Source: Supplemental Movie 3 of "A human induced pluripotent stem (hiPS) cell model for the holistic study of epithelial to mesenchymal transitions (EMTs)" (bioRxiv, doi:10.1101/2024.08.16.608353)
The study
The authors induce EMT in human induced pluripotent stem cells (WTC-11 line) grown as flat 2D colonies or as 3D lumenoids (hollow spheres of one epithelial-like cell layer, apical sides facing the lumen, basal sides outward, anchored to glass), and follow the cells by live imaging.

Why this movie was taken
It is part of a close look at cells and basement membrane in lumenoids after EMT induction with CHIR99021 (a GSK3β inhibitor that activates the Wnt pathway), in medium with dilute Matrigel. Green is mEGFP-tagged histone H2B (nuclei). Magenta is a dye-conjugated human-specific anti-collagen IV antibody, which labels basement membrane made by the cells and not the mouse-derived Matrigel. Single panel, a single XY slice near the middle of the lumenoid, spinning-disk confocal, one frame every 3 min. The printed clock is time after EMT induction (hh:mm), from 29:48 to 31:51. The white arrow follows one nucleus. Scale bar 10 µm.

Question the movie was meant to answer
Where is the arrowed nucleus relative to the basement membrane over time, and does its position or shape, or the membrane near it, change?

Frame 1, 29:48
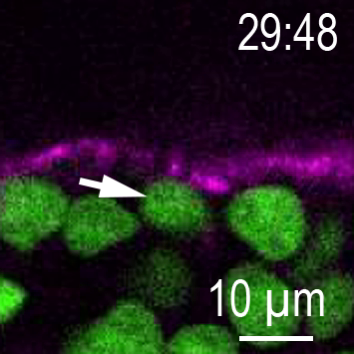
Around 30 h after CHIR99021 activated Wnt signalling, the cells at the lumenoid's edge still lie behind their own basement membrane, but that sheet is uneven. A lumenoid is normally a single epithelial layer facing a lumen, its basal surfaces resting on a membrane whose collagen IV network provides adhesion and a mechanical barrier. In EMT generally, cells loosen their junctions and lose polarity, and they may breach or remodel this sheet. The movie asks whether one nucleus, the stiffest large cargo a migrating cell carries, moves or deforms relative to it.

The collagen IV antibody marks the boundary between the cells and the outside Matrigel. The membrane is thick beside the arrowed cell on one flank and arched on the other, but directly over that cell it is faint, with a small punctum and a dense patch at its shoulder. This could be a thinned or open site, though one optical slice cannot separate a hole from membrane tilted out of plane or poorly labelled.

The arrowed nucleus sits just inside, a smooth oval about 9 by 7 µm, with no constriction. Its even H2B signal indicates interphase. Other nuclei lie several deep, so the tissue here no longer looks like a simple monolayer, although an oblique cut or staggered nuclei could contribute.

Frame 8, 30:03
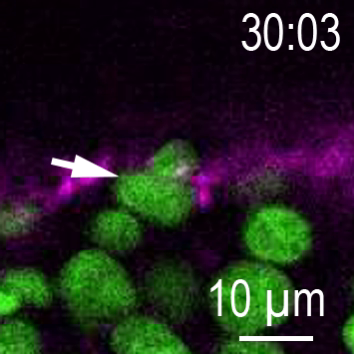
The arrowed nucleus is starting to squeeze outward through a small hole in the basement membrane, and the hole appeared before the nucleus entered it. Between 29:48 and 29:51 a dark spot about 2.5 µm wide, ringed by collagen IV, appeared in the faint stretch over the nucleus, and at 29:54 it still held almost no H2B. The nucleus had tilted toward this stretch by 29:51, and at 29:57 a small dim bud entered exactly this spot. Within about six minutes the bud grew into a lobe roughly 5-6 µm wide, which now reaches the outer side of the collagen IV layer. The main body is still inside, joined to the lobe at a waist. Collagen IV lies at this waist and as a dense patch turned along the nucleus's flank, so the hole's edges are probably being stretched and pushed aside.

The spot could have opened or moved into the slice, and an unlabelled protrusion may have filled it. In cancer spheroids, protrusions 2-4 µm wide cross the membrane before the nucleus follows (PMC10605924). H2B stays diffuse, so this is deformation rather than mitosis. Undifferentiated stem cells lack lamin A/C in the nuclear lamina (PMC3344930); if these cells still have little of it 30 h after induction, that could ease such herniation. Actomyosin force is a likely driver, but the cytoplasm is unlabelled. An overlapping second nucleus is possible, though the bud's progressive growth argues against it. Neighbouring nuclei also shift, so tissue movement contributes to the displacement.

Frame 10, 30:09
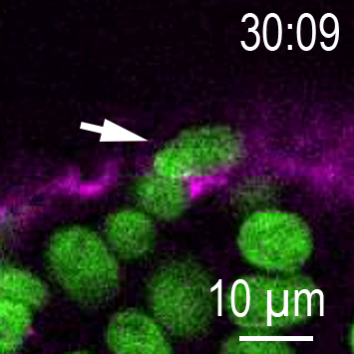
Most of the arrowed nucleus now appears to have passed through the opening, and the transit speeds up: the outer lobe lengthens from about 6 to 8.5 µm by 30:06, then to roughly 12 µm by 30:09. Over the last step the inner portion shrinks from about 10 to 7.5 µm wide and dims. This reciprocal change supports a single nucleus passing through a constriction, although the dimmer part could be leaving the focal plane or be a second nucleus close behind. H2B is brightest just outside the neck, perhaps from compacted or overlapping chromatin.

The lobe bends to run along the membrane's outer face, so the cell may be pulling itself along that surface, with Matrigel resisting a straight exit. The dense collagen IV patch, upright beside the nucleus until 30:06, now lies obliquely beneath the lobe, while the opposite edge curls outward. The membrane thus seems to be bent aside by the passing nucleus; proteolysis cannot be judged here.

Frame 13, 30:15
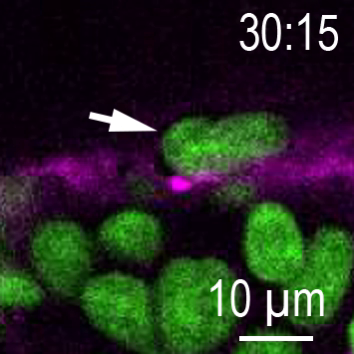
The arrowed nucleus now seems to have completed its exit, and it lies along the outer face of the basement membrane. By 30:12 the inner portion is gone from the neck, while the outer nuclear profile extends to about 17 µm and its front advances about 6 µm. By 30:15 the front has barely moved further and the rear end has rounded up, consistent with release from the constriction.

A notch and a bright H2B band still divide the profile. They could mark a fold or compacted chromatin left by squeezing. The profile is now roughly twice its starting area, but it grew gradually, from about 57 µm² when the bud first showed to 83 at 30:03, 98 at 30:09 and 107 at 30:15. That steady growth fits one nucleus flattening or moving into the slice as it passes, although two overlapping nuclei cannot be excluded.

The dense collagen IV patch stays beneath the nucleus, shrinking to a compact spot at the former neck, and the opposite edge no longer curls outward. The displaced edges are probably relaxing back, but collagen IV remains faint between them, so closure is not evident.

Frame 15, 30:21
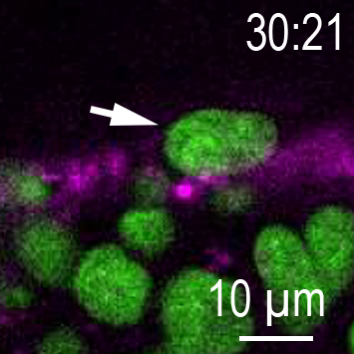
The arrowed nucleus has stopped advancing and is relaxing outside the basement membrane. It shortens steadily from about 17 to 15 µm and thickens slightly, with its front drawing back while its rear stays near the former neck. The notch shallows and the bright H2B band spreads into a diffuse patch, as expected if chromatin and envelope recover elastically once the constriction is gone. This favours one deformed nucleus, but the profile is still about twice its starting area and its front half stays dimmer, so a second overlapping nucleus remains possible.

The compact collagen IV spot has shifted about 1 µm inward, away from the nucleus, and a thin strip links it to the thick membrane beneath the nucleus's front. The displaced edge is probably settling back. On the other side, collagen IV is still faint and patchy, so the gap has not visibly resealed. A dim, out-of-focus nucleus lies near this gap and another has shifted about 2 µm toward it, but neither is seen entering.

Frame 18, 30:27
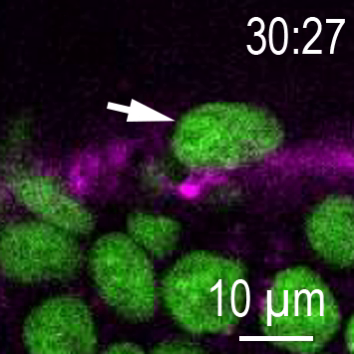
The arrowed nucleus is recovering a smooth shape outside the basement membrane. The notch is gone by 30:27, leaving a single rounded oval, and the bright H2B band has largely blended in, though the rear half remains brighter. This fits chromatin and envelope relaxing after compression and further favours one nucleus over two. Its length has nearly plateaued at about 15 µm, so fast recoil is probably over. The still-large profile may mean it is spread along the membrane's outer face.

The nucleus has also lifted about 1 µm outward, opening a dark space between its rear and the bright collagen IV spot. From that spot, a clearer oblique strip now runs to the thick membrane beneath the nucleus's front, so the spot is probably the folded or thickened free edge of the torn sheet. Collagen IV remains weak across the gap.

The dim H2B haze in the gap persists and shifts about 1.5-2 µm outward, until it lies beside the arrowed nucleus's rear. It stays too faint to show whether a second cell is following or an out-of-focus nucleus is drifting. The dim nucleus beneath the arrowed one's front fades, and the one below the gap tapers without advancing. Deeper nuclei rearrange by several micrometres, although focal drift could contribute.

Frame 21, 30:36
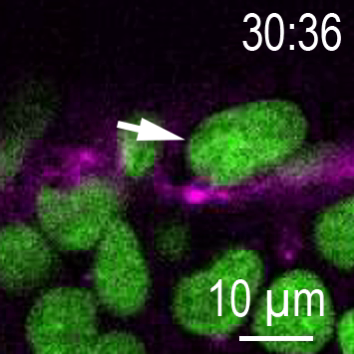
A second nucleus now appears in or just outside the weak stretch of basement membrane, so this site may serve more than one cell. The H2B haze stayed beside the arrowed nucleus's rear at 30:30. By 30:33 it is gone from there, and a small sharp profile lies about 3-4 µm nearer the neighbouring flank, growing to about 5 by 8 µm by 30:36. This could be the same nucleus shifting along the gap or a different one. No nucleus is seen crossing from inside within the slice, so it may be entering the focal plane after crossing elsewhere, or simply drifting into focus.

The arrowed nucleus stays outside and keeps changing shape: it shortens and thickens until 30:33, then re-elongates to about 16 µm while its front swings outward off the membrane. Elastic recoil alone would not re-elongate it, so the cell is probably pulling on it, or it is rotating within the slice. The bright collagen IV spot persists beneath its rear, now with a faint strip reaching toward the gap. That could be the torn edge settling flat, but resealing is not shown.

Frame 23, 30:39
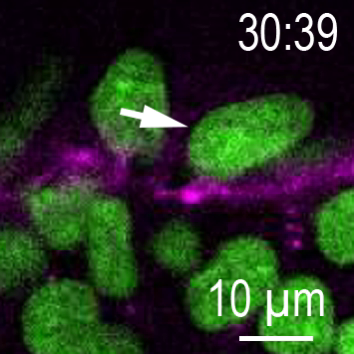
A second cell has now placed most of its nucleus outside the basement membrane, beside the arrowed one, which strengthens the idea that this weak site serves more than one cell. In three minutes its profile grows from about 5 by 8 µm to 10 by 14 µm, its outer end advances about 9 µm, and its rear pulls about 3 µm outward. The outward shift of the rear suggests real movement, but such rapid growth also requires nuclear volume to enter the slice, so its passage was probably largely out of plane.

Collagen IV forms a short strand turned outward at this nucleus's rear, facing the strip that ends near the bright spot, with a dark gap of roughly 3-4 µm between them. The site therefore appears still open, its edge probably dragged outward.

The arrowed nucleus lengthens slightly to about 17 µm and lifts about 1 µm further off the membrane. Inside, an elongated nucleus shifts 2-3 µm outward and now lies just beneath the membrane near the gap, without entering it.

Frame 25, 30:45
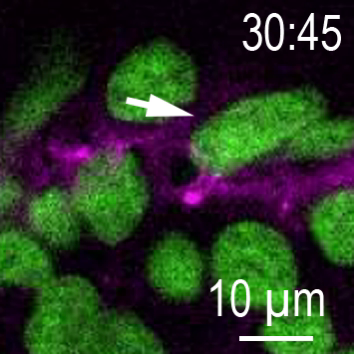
The second cell has now cleared its nucleus from the basement membrane, and another nucleus is moving up behind it, so outward movement here looks repeated rather than a single event. The second nucleus's rear withdraws outward by about 4-5 µm at a steady rate while its front gains little. It rounds from about 10 by 14 to 12 by 11 µm, consistent with recoil after confinement. Behind it, the elongated inner nucleus advances 6-7 µm and broadens, and its outer end now meets the collagen IV without clearly crossing. A small round nucleus nearby moves inward instead, so uniform tissue drift cannot explain this advance.

Hazy collagen IV now lies between these two nuclei, but a dark hole about 3 µm wide remains beside the arrowed nucleus, so repair is unproven. The arrowed nucleus stays outside and elongated. Another profile sharpens between its front and the membrane; it is probably a neighbour entering focus, which reopens the possibility that overlap enlarged the arrowed profile earlier.

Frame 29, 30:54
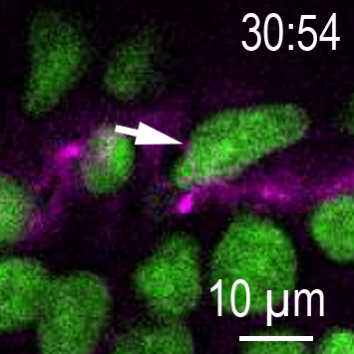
A third cell is now carrying its nucleus into the same weak stretch of basement membrane, so the site still behaves as a shared exit. Its rear moves outward steadily by about 7 µm and its outer end by 3-4 µm, placing the nucleus level with the bright collagen IV edges on either side. Its profile shrinks from about 10 by 13 to 7 by 9 µm. Squeezing may contribute, but some of its volume has probably left the slice. Collagen IV overlaps its outer cap, so a sheet may still drape it, and full exit is not shown. Deeper nuclei do not advance with it, arguing against bulk drift.

The second nucleus fades outside, probably moving out of plane. The arrowed nucleus stays outside but slips back 2-3 µm, its tapered rear covering the dark hole beside the bright spot. Its profile stays large as the neighbour at its front disappears, favouring one elongated nucleus. The membrane has not visibly resealed.

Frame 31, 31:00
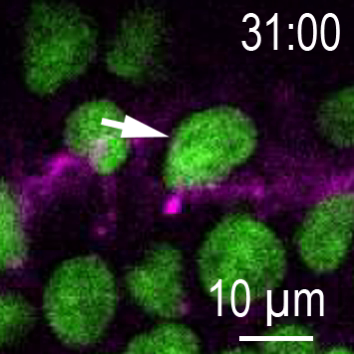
A third cell is now squeezing its nucleus out through the weak site, much as the arrowed one did earlier. By 30:57 its nucleus is two-lobed. By 31:00 the outer lobe has grown to about 8 µm wide while the inner one shrinks to roughly 5 µm, with collagen IV at the waist and a bright membrane edge pointing at it. This reciprocal change suggests chromatin passing through a constriction, so squeezing explains more of the narrowing in my last note than I allowed, although two overlapping nuclei cannot be excluded. No nucleus follows into the space behind it.

The arrowed nucleus stays outside and shortens from about 19 to 15 µm, becoming a broader teardrop. Its front retracts some 7 µm, of which about 2 µm is drift shared with nuclei inside, while its tapered rear remains beside the bright collagen IV spot. Pulling on its front has probably relaxed, perhaps while its rear stays tethered near the membrane edge; partial tilting out of the slice is an alternative.

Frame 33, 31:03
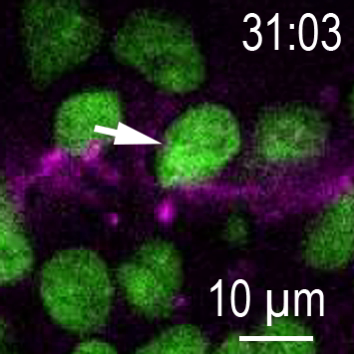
The third cell has now pulled its nucleus clear of the constriction. The inner lobe is gone from the neck, the rear has moved outward by about 2-3 µm, and the two lobes have become one rounded profile of about 9 by 8 µm. That continuity favours a single squeezed nucleus over two overlapping ones. Dense collagen IV lies directly behind it, with hazier strands further in, so the membrane edge was probably carried outward and may be settling. A weakly labelled stretch remains between these strands and the bright spot, so resealing is still unproven.

The arrowed nucleus stays outside, shortens slightly to about 14 µm, and its tapered rear becomes blunt as a gap of about 2 µm opens from the bright collagen IV spot. If its rear was tethered there, that hold has probably released.

Just inside the membrane, a large nucleus almost vanishes while another profile appears outside. No crossing is visible, so movement through the focal plane is the safer reading.

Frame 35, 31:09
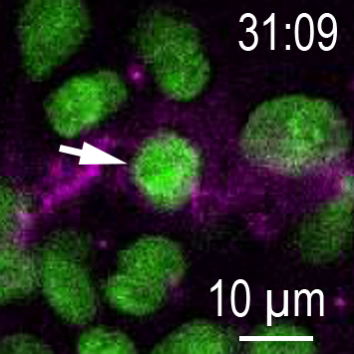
The arrowed nucleus is slipping back toward the site it came through, and it now sits level with the weak stretch of basement membrane, so its exit was not a steady one-way advance. Over six minutes its centre moves about 3-4 µm inward and 4 µm along the membrane, mostly after 31:06, while the third cell's nucleus moves about 2-3 µm outward, so bulk drift cannot explain the return. The arrowed nucleus also rounds from about 14 µm long to 9 by 11 µm without condensed chromatin. By 31:09 collagen IV overlaps its edge but not its core, a pattern absent from the third nucleus and from the arrowed nucleus at 31:03. It therefore probably sits in a hole seen partly face-on. The cell has probably lost its forward grip and is being pulled back, perhaps by a trailing process still anchored inside, although tilting out of the slice could also shorten the profile.

The bright collagen IV spot vanishes by 31:06, and the membrane beyond the nucleus becomes faint and diffuse. Behind the third nucleus, clumps give way to an oblique, outward-tilted strand, probably the other free edge. A focal shift may contribute, as a neighbouring outside nucleus enlarges. The nucleus now occupies the gap, so resealing still cannot be judged.

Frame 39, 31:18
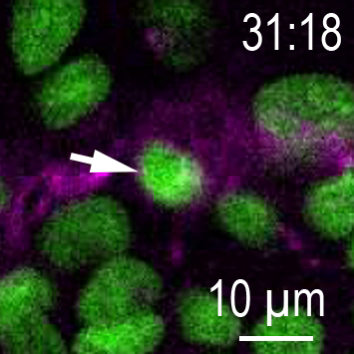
The arrowed nucleus has largely stalled at the weak stretch of basement membrane, neither pulled fully back inside nor moving out again. Its centre shifts only about 1 µm, while its profile shrinks slightly, to about 8 by 9 µm, and becomes angular. Collagen IV still overlaps its edge, most strongly on the side away from the neighbouring flank, and leaves its core free, so the nucleus probably still plugs the hole. Resistance from the membrane or opposing pulls could hold it there, though tilting could also change its outline. The third nucleus moves another 2 µm outward.

Just inside the neighbouring flank, the inner nucleus fades after 31:12 while the dim one that overlapped its outer end grows into a broad profile against the collagen IV strip. This looks more like one nucleus replacing another in the slice than a single nucleus advancing. The strip thickens and becomes an arch over it, suggesting that this flank still contains cells and bends under load.

On the other side, a small nucleus grows steadily from a faint haze, more like entry into focus than crossing. Collagen IV there remains fragmented, and a gap of about 4-5 µm separates the strip from the arrowed nucleus, so resealing is still not evident.

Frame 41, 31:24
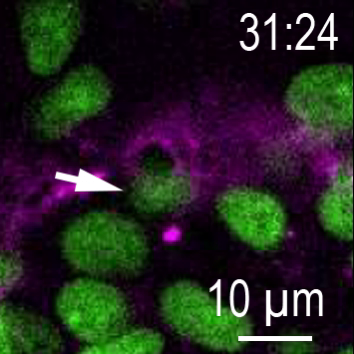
The arrowed nucleus is withdrawing from its outer position or sinking out of the slice, so its stall at the weak site has ended. By 31:21 its bright outer part shrinks to a lobe about 5 µm wide, with a dim part on the inner side. By 31:24 the bright lobe is gone, leaving a dim profile of about 8 by 6 µm whose centre lies 2-3 µm further in. This resembles the exit in reverse, perhaps driven by recoil or contraction, but the fading H2B means tilting or out-of-plane movement probably contributes.

Where the outer lobe was, collagen IV now arches around a dark space about 4 µm wide, nearly free of H2B. This continues the collagen IV rim that overlapped the nucleus's edge from 31:09, so the space is probably the hole it occupied, seen partly face-on and now vacated on its outer side. The cell's unlabelled cytoplasm may still fill it. A pouch of membrane around the nucleus, or an arch of membrane entering the slice, is still possible.

Just inside the nucleus, collagen IV brightens into a compact spot, possibly a folded membrane edge or detached fragment. Resealing remains unproven.

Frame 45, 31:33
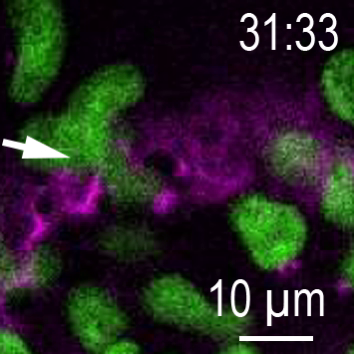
The arrowed nucleus appears to reverse and squeeze out again, so the withdrawal was probably a temporary setback. It stays dim and shifts less than 2 µm until 31:27. By 31:30 it has brightened into a wedge pointing outward between the upright collagen IV edge of the neighbouring flank and the bright spot. By 31:33 a dim tail about 7 µm long remains in the gap, and its outer end runs past that edge into a bright H2B region outside, while deeper nuclei shift little.

Such speed after a pause suggests renewed actomyosin pulling, perhaps with sideways traction on the membrane. However, the third nucleus had bent and extended toward the gap by 31:30, and the bright region is probably where it overlaps the arrowed one, so how far the arrowed front has gone is hidden. A broad lobe along the outer face of the flank appears within one interval where no H2B lay before, and is probably another nucleus entering the slice.

The flank's edge brightens into a hook and the spot moves about 4-5 µm outward, consistent with edges being dragged by the cell. They remain roughly 7 µm apart, so the site looks open. The dark hole beside it, where the withdrawing lobe had been, stays free of H2B, so this advance seems to take a different path.

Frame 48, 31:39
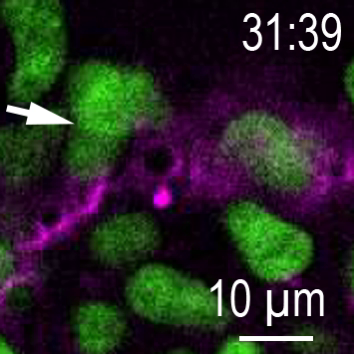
The arrowed nucleus has probably pulled its rear through the opening, completing a second exit from the basement membrane. Its dim tail, about 7 µm long in the gap, shortens by 31:36 and is gone by 31:39, leaving a rounded rear just outside the collagen IV edge. The tail could also have slipped out of focus. The bright H2B region outside is probably two overlapping nuclei, since it has a separate side lobe and the bent third nucleus still reaches this spot; its area, near 137 µm², is also too large for one of them. The broad lobe along the flank fades into a separate dim profile, so it belongs to another nucleus.

The flank's clumps and hook straighten into a smooth oblique strip, as if a displaced edge were settling once unloaded. The spot becomes compact, still about 8 µm from the strip's tip, with only haze between, so the site has not visibly resealed. Just inside, a nucleus sharpens without advancing, so it is probably entering focus rather than following.

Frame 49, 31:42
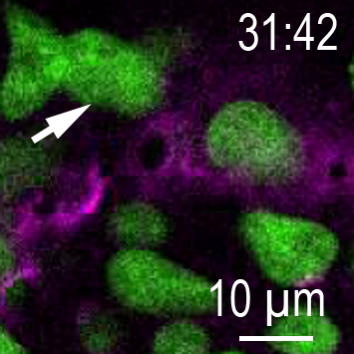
The arrowed cell has now carried its nucleus well clear of the basement membrane, which strengthens the case for a second exit. In three minutes the rear of its profile moves outward by about 8 µm and its front by about 4 µm, leaving roughly 7 µm between the nucleus and the nearest collagen IV edge. The faster rear fits release and recoil after confinement, although the dim rear lobe could partly have left the slice. The profile now also meets the curved outermost nucleus, which had been separate through 31:39. Bright H2B patches along the merged profile suggest that the third nucleus still overlaps the arrowed one, so its true outline is uncertain.

The end of the flank's collagen IV strip turns from oblique to upright, toward the departed nucleus, so the edge was probably dragged outward and has not settled as I suggested. The bright spot disappears, more likely by leaving focus than by degradation. The collagen-poor hole, about 3-4 µm wide, persists in hazy label that may be membrane seen nearly face-on. Inner nuclei shift 2-3 µm without entering the gap, and no resealing is visible.

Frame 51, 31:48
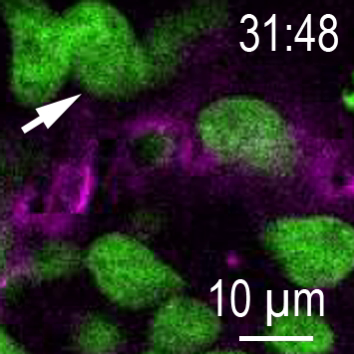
The arrowed cell stays outside the basement membrane, so the second exit now looks sustained. The inner border of its nuclear profile moves outward by another 2-3 µm by 31:45 and then hardly changes. The side lobe nearest the membrane dims, leaving a broader, rounder profile. This fits recovery after confinement, though part of that lobe may have left the slice or belong to a dim elongated nucleus beside it. A dark cleft deepens between this profile and the curved outermost nucleus. The third nucleus probably still overlaps the arrowed one, because H2B is brightest along the profile's outer side and the profile is far larger than when the arrowed nucleus stood alone at 31:09, about 76 µm². Its rounding therefore cannot be read as the shape of one nucleus.

The flank's collagen IV edge stays upright and extends about 2 µm further outward, with a fainter sheet beside it, suggesting a displaced fold rather than elastic return. Faint H2B now appears inside the collagen-poor hole, so it probably holds a cell just out of plane and may not be an empty passage. No inner nucleus enters the gap, and resealing remains unproven.

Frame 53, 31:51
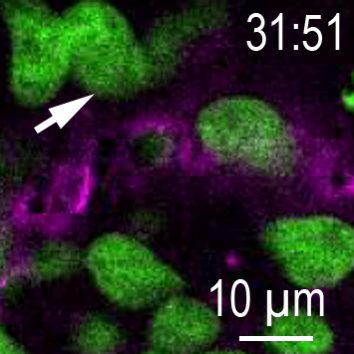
The cells and basement membrane show no measurable change in this last step, but this is not evidence that they paused. The H2B and collagen IV signals match those at 31:48 down to their fine grain, so the image is probably repeated and says nothing about these three minutes. Only the arrow moves, and it now points more squarely at the broad profile beside the curved outermost nucleus rather than at the cleft between them, which supports the identification in my last note.

The movie therefore effectively ends with the arrowed nucleus outside the collagen IV layer and in interphase, its exact outline hidden by a probable overlap with the third nucleus, after an exit, a partial return and a probable second exit. The flank's membrane edge still stands upright and the stretch beside it remains poorly labelled. Cells probably pushed through a weak, deformable site, but this single slice cannot show whether they degraded the membrane, or whether the gap later reseals.

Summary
About 30 h after CHIR99021 activated Wnt signalling, lumenoid cells were leaving through a weak stretch of the basement membrane they had made themselves. In general, a collagen IV network supports the basal side of an epithelium and restrains cells, so the nucleus, as the largest stiff cargo, tends to limit passage. At 29:48 the arrowed nucleus lay just inside faint collagen IV. By 29:51 a hole about 2.5 µm wide showed over it, and at 29:57 the nucleus budded into that hole. It narrowed at a waist, emerged by 30:15 and regained a smooth outline by 30:27. Other nuclei appeared outside beside it (30:36-30:45), and a third squeezed through as two lobes (30:57-31:03). The arrowed nucleus stayed outside until about 31:03, slipped back by 31:09 into what looks like a ring of collagen IV, and was dim and further in at 31:24. It then probably left again (31:30-31:42) and ended outside. The H2B signal stayed diffuse, so these shape changes were not mitosis. Actomyosin pulling probably drove them, but neither cytoplasm nor force was visible.

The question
The movie answers partly. The arrowed nucleus starts inside the collagen IV layer (29:48), crosses with a lobe and waist (30:03-30:09), and lies outside as a large oval (30:15-30:27), then a teardrop (31:00). Its position and shape therefore clearly change. The return (31:09-31:24) is supported by the collagen IV that overlaps the nucleus's edge and by the 4 µm hole left where its outer lobe had been, but the nucleus also dims, so part of it left the slice. The second exit (31:30-31:42) is less certain, because the nucleus overlaps the third nucleus and is identified mainly by the arrow. The nearby membrane also changes: a small hole appears before the first crossing, its edges bend and form a bright spot, and a hole and an upright edge remain at the end. One slice cannot always separate a hole from tilted membrane, or show degradation or resealing.

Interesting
1. A small hole appeared before the nucleus entered it, several nuclei then emerged near this site, and the third deformed much like the first. A protrusion may open the path and nuclei stretch it, or all may exploit an existing defect. In cancer spheroids, protrusions cross the membrane before nuclei do (PMC10605924). Confidence is moderate. Test with a membrane reporter and full 3D stacks, or by laser-ablating a small membrane patch and counting exits there.

2. The nucleus slipped back and probably left again, so exit may be reversible until the cell gains outside traction or releases an inner attachment. Confidence is moderate for the return and low to moderate for the second exit, given out-of-plane movement and overlap. Test with membrane and myosin reporters in 3D, with acute ROCK or myosin inhibition.

3. Collagen IV edges bent, hooked and stood upright beside passing nuclei, and a compact spot repeatedly formed near the gap. Cells may push membrane aside and fold it, with or without proteolysis; in cancer spheroids, blocking proteases shrank perforations more than blocking myosin II did (PMC9498339). Confidence is moderate for deformation and low for mechanism. Test with MMP inhibitors, a cleaved-collagen probe and endogenously tagged collagen IV, which would also check whether the bound antibody alters the membrane.

